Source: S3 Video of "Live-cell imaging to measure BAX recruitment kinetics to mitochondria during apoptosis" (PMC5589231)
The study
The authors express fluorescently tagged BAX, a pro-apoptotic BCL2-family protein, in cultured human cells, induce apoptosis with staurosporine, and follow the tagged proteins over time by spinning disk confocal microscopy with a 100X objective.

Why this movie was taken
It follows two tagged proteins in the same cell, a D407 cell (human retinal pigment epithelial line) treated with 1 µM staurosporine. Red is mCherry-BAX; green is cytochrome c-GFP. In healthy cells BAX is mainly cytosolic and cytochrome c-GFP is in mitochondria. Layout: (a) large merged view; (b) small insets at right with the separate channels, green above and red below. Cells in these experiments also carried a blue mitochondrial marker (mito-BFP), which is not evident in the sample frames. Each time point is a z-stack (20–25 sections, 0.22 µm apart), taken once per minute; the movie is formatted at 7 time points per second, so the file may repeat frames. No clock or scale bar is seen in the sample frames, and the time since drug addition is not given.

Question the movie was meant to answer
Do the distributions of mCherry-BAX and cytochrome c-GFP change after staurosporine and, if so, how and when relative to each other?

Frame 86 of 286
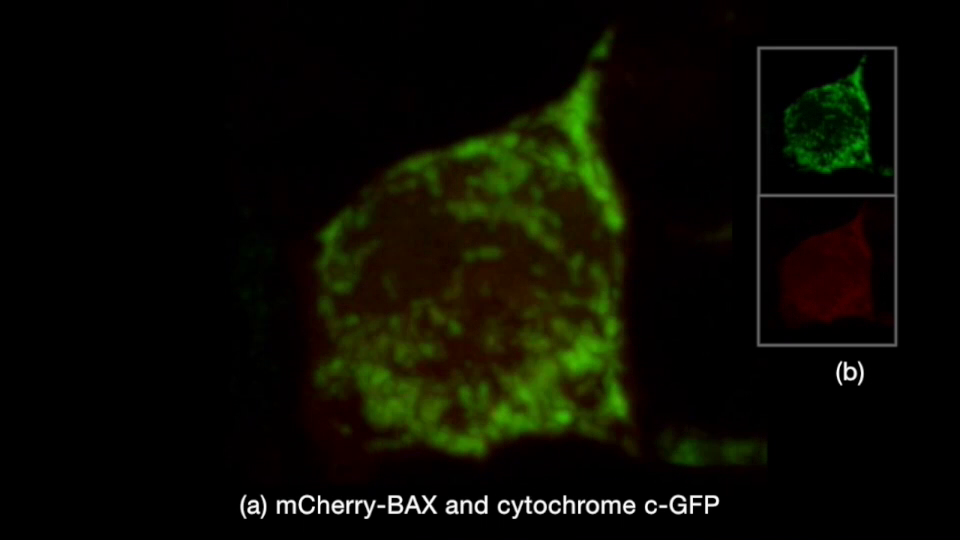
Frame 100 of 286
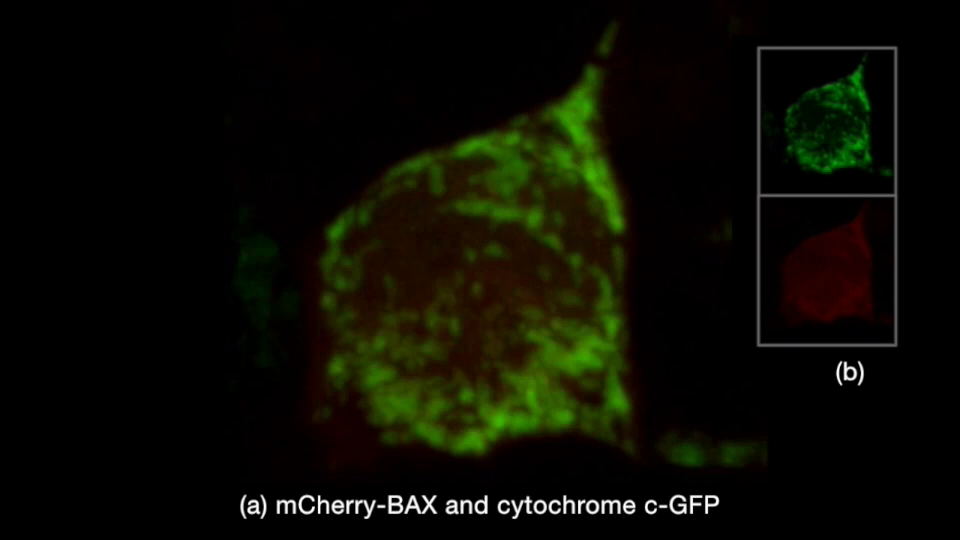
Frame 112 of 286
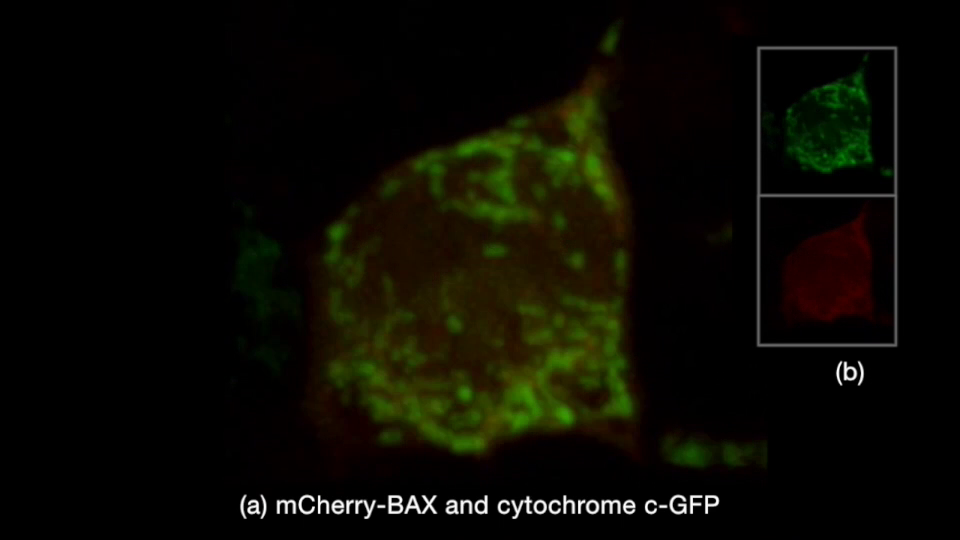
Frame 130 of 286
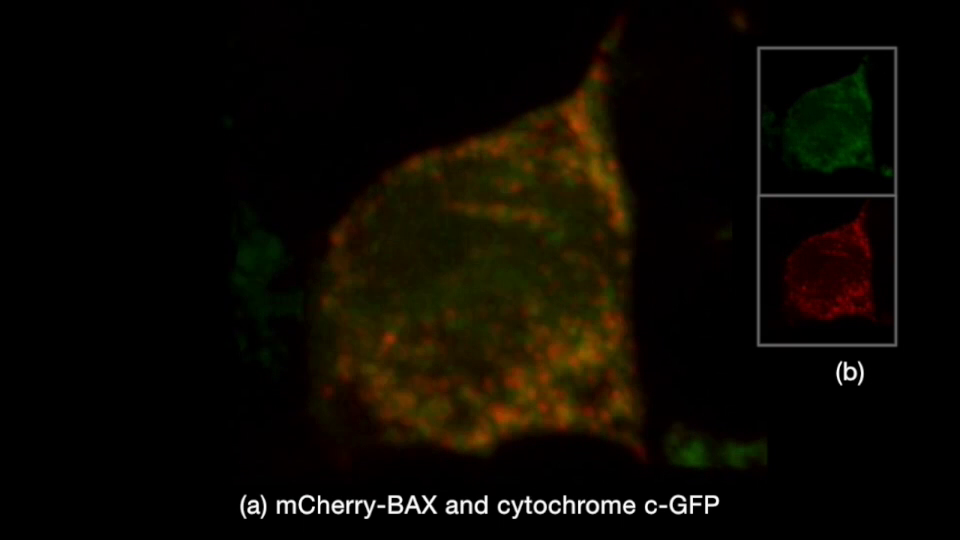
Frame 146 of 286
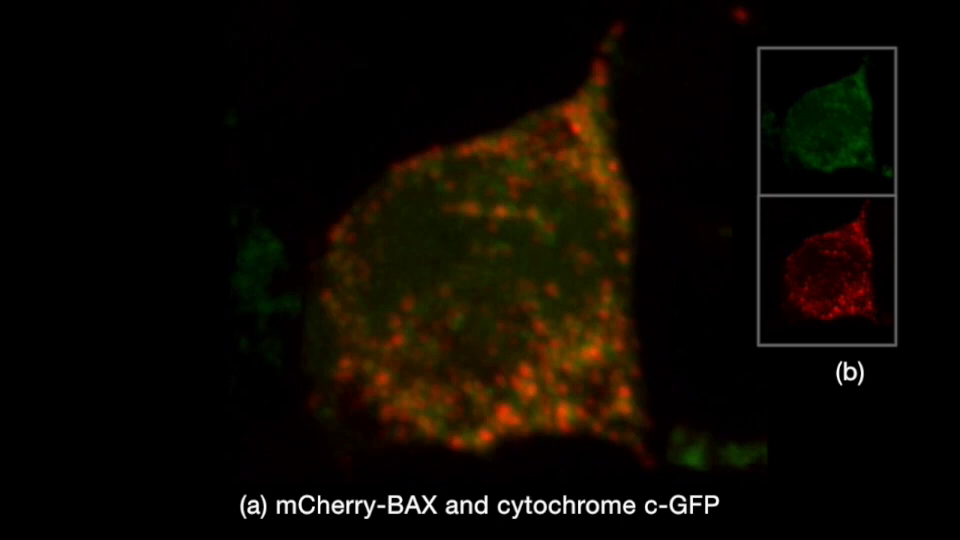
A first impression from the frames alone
Outer-membrane permeabilisation starts in patches, and local BAX signal already stands out in the same patches. Seen: at the sheet frame labelled 112, cytochrome c-GFP is strongly reduced at the process base and flank and partly reduced in the lower mass. mCherry-BAX stands out there, with no clear puncta, while the thread, the central rod and the process tip keep cytochrome c. By frame 115 almost all mitochondria are empty. Known: permeabilisation can spread as a wave, and BAX insertion can be too sparse to see as clusters. Inference: release and the first BAX accumulation may be coupled locally within one time point, so the cell-wide order 'release first, BAX later' may hold only for large clusters. Two caveats. Soluble BAX may only be unmasked as the overlapping cytochrome c signal falls. A 20-25 section stack takes part of each minute, so mitochondria in later-scanned sections could look emptier, and the two channels may not be simultaneous.

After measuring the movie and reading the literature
Cytochrome c leaves unevenly; visible BAX follows later
In one dying human cell, about a third of the mitochondria lose cytochrome c a minute before most of the rest, but no clear BAX rise is measurable in the emptied places until later minutes, so the red seen there at that moment is mostly BAX signal already present and uncovered as the green fades.

In apoptosis BAX perforates the mitochondrial outer membrane and cytochrome c escapes. The first reader proposed that escape starts in patches where BAX already stands out. This could not be tested in a second cell: neither other movie carries cytochrome c. Raw stacks, needed to exclude section order, are unavailable. Everything below is one cell.

The movie holds 67 one-minute stacks, each repeated for four or five frames; frame 112 belongs to the stack at 108-112. In that stack 24 of 74 mitochondrial spots lost over half their cytochrome c contrast, 42 more in the next and 8 later. The same rule in quiet steps loses 0-3 of about 70. So release is uneven. The process base and flank fell furthest of the regions measured, to 0.60 and 0.55, against 0.75-0.87 in other emptying regions and no fall at the tip. But 'patches' is generous: early spots are scattered, none falls in the base box, one late spot does, and spatial correlation matches quiet intervals. Much of the split between the first two stacks could be scan timing; the 8 later spots are harder to explain that way.

The BAX half is not confirmed. At base and flank BAX changed by +1 to +4%, and neither region rose in both displays. Taken together against other mitochondrial regions, the step was third of 17, so not distinctive. Only 2 of 24 early spots exceeded baseline by 5%, against 14 of 42 that emptied later, perhaps through motion bias. The red-to-green ratio doubled because green fell while red stayed nearly flat. A rise of about 4% where cytochrome c fell by 40% is at the detection limit, so a small one remains possible.

A minute later BAX rose 11-16% at base and flank, but also at lower right, which had not emptied early. Block correlations turn positive then, yet weaken once starting intensity is held fixed, and spots emptied first and second gain BAX alike. Delayed local coupling is therefore weakly supported.

The source plots cytochrome c leaving 2.5 +/- 3 minutes before BAX initiation in 53 foci (Fig 6) and argues that the first BAX molecules are below detection; S3 Fig shows release without mitochondrial puncta. It describes BAX initiation as near-synchronous. I found no spatial map of release.

Verdict: uneven release is seen; its cause is untested. The red at that stack is most likely unmasked, pre-existing BAX signal. That release precedes only detectable BAX is already the paper's own explanation.

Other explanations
1. A small true BAX rise at base/flank within the same minute. For: pooled +2.0% and +2.6%, third of 17 steps; loss-BAX covariance -16 against quiet -24 +/- 4, range -31 to -15. Against: neither region rises in both displays; early spots 2 of 24 above 1.05; lower green contrast alone could shift the covariance. Probability 0.2.
2. Scan order within a stack explains the early/mid split at tp26 versus tp27. It cannot be tested on projected images. 8 of 74 spots were late by more than one stack, and a perinuclear bright spot was full at tp27 (window maximum, identity not tracked), which one scan does not explain; but 66 of 74 emptied within two stacks, so most of the asynchrony could be scan timing. Probability 0.35.
3. Motion or focus. The same rule loses only 0-3 of about 70 spots per quiet step, so motion cannot produce 24 of 74; it does give negative loss-BAX correlation in quiet intervals (-0.27 to -0.52), which could hide weak coupling.
4. Mitochondrial density drives the later loss-BAX link. With starting G and R held fixed: tp27 0.12-0.19 (all below the 5% line), tp28 0.16-0.31 (20 px below it), tp29-31 -0.02 to 0.14. Probability 0.6 for most of that link.
5. Green bleed into red: about 0.07, and green loss would lower R.

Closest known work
Nearest: PMC5589231 (opened): same movie and experiment; per-focus lead of cytochrome c over detectable BAX and the below-detection explanation are in print. Left as new: only a count of early, mid and late emptying in this one cell, and a null test of BAX in the early places. It cites refs 29 and 47 for release before BAX redistribution.
PMC8141144 (opened): says release is nearly instantaneous with BAX initiation and before large oligomers; no spatial map in the passages read.
PMC4755111 (opened): fixed U2OS cells; all mitochondria with BAX rings (n > 200) had released cytochrome c, not all emptied ones showed a ring; no time order in passages read.
PMC4352766 (opened): a minority of mitochondria can permeabilise after sub-lethal stress; here nearly all do.
PMC8106609 (opened): review; passages read do not describe waves.
From memory, not retrieved by search: papers on intracellular waves of cytochrome c release preceding Bax redistribution and on spatial variability of permeabilisation. Leads only.

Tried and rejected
First spot classification used overlapping classes (21+44+22 for 84 spots) and background-sensitive intensity; replaced by exclusive, contrast-based classes with a quiet-interval control. In a check late spots gained less BAX at tp28 (p 0.0007-0.03), but many were weak spots over the nucleus; in a check the 8 late spots had tp28 median 1.112 against 1.137 early. At tp26 one inset region (lower right, z 2.4, +1.4%) exceeded noise without emptying early, and a central spot box that did not lose green rose 4.2% (z 1.6): both count against a base-specific BAX signal. Plane and autocorrelation tests: no wave. S1 BAX onset: 97 of 210 blocks at tp36-37, 8 earlier, long late tail, plane R2 0.07; the main-movie onset measure had outliers in moving or thin blocks (s.d. 11 tp) and was not used. S2 was viewed and checked for frame steps only. Checks failed and were redone.

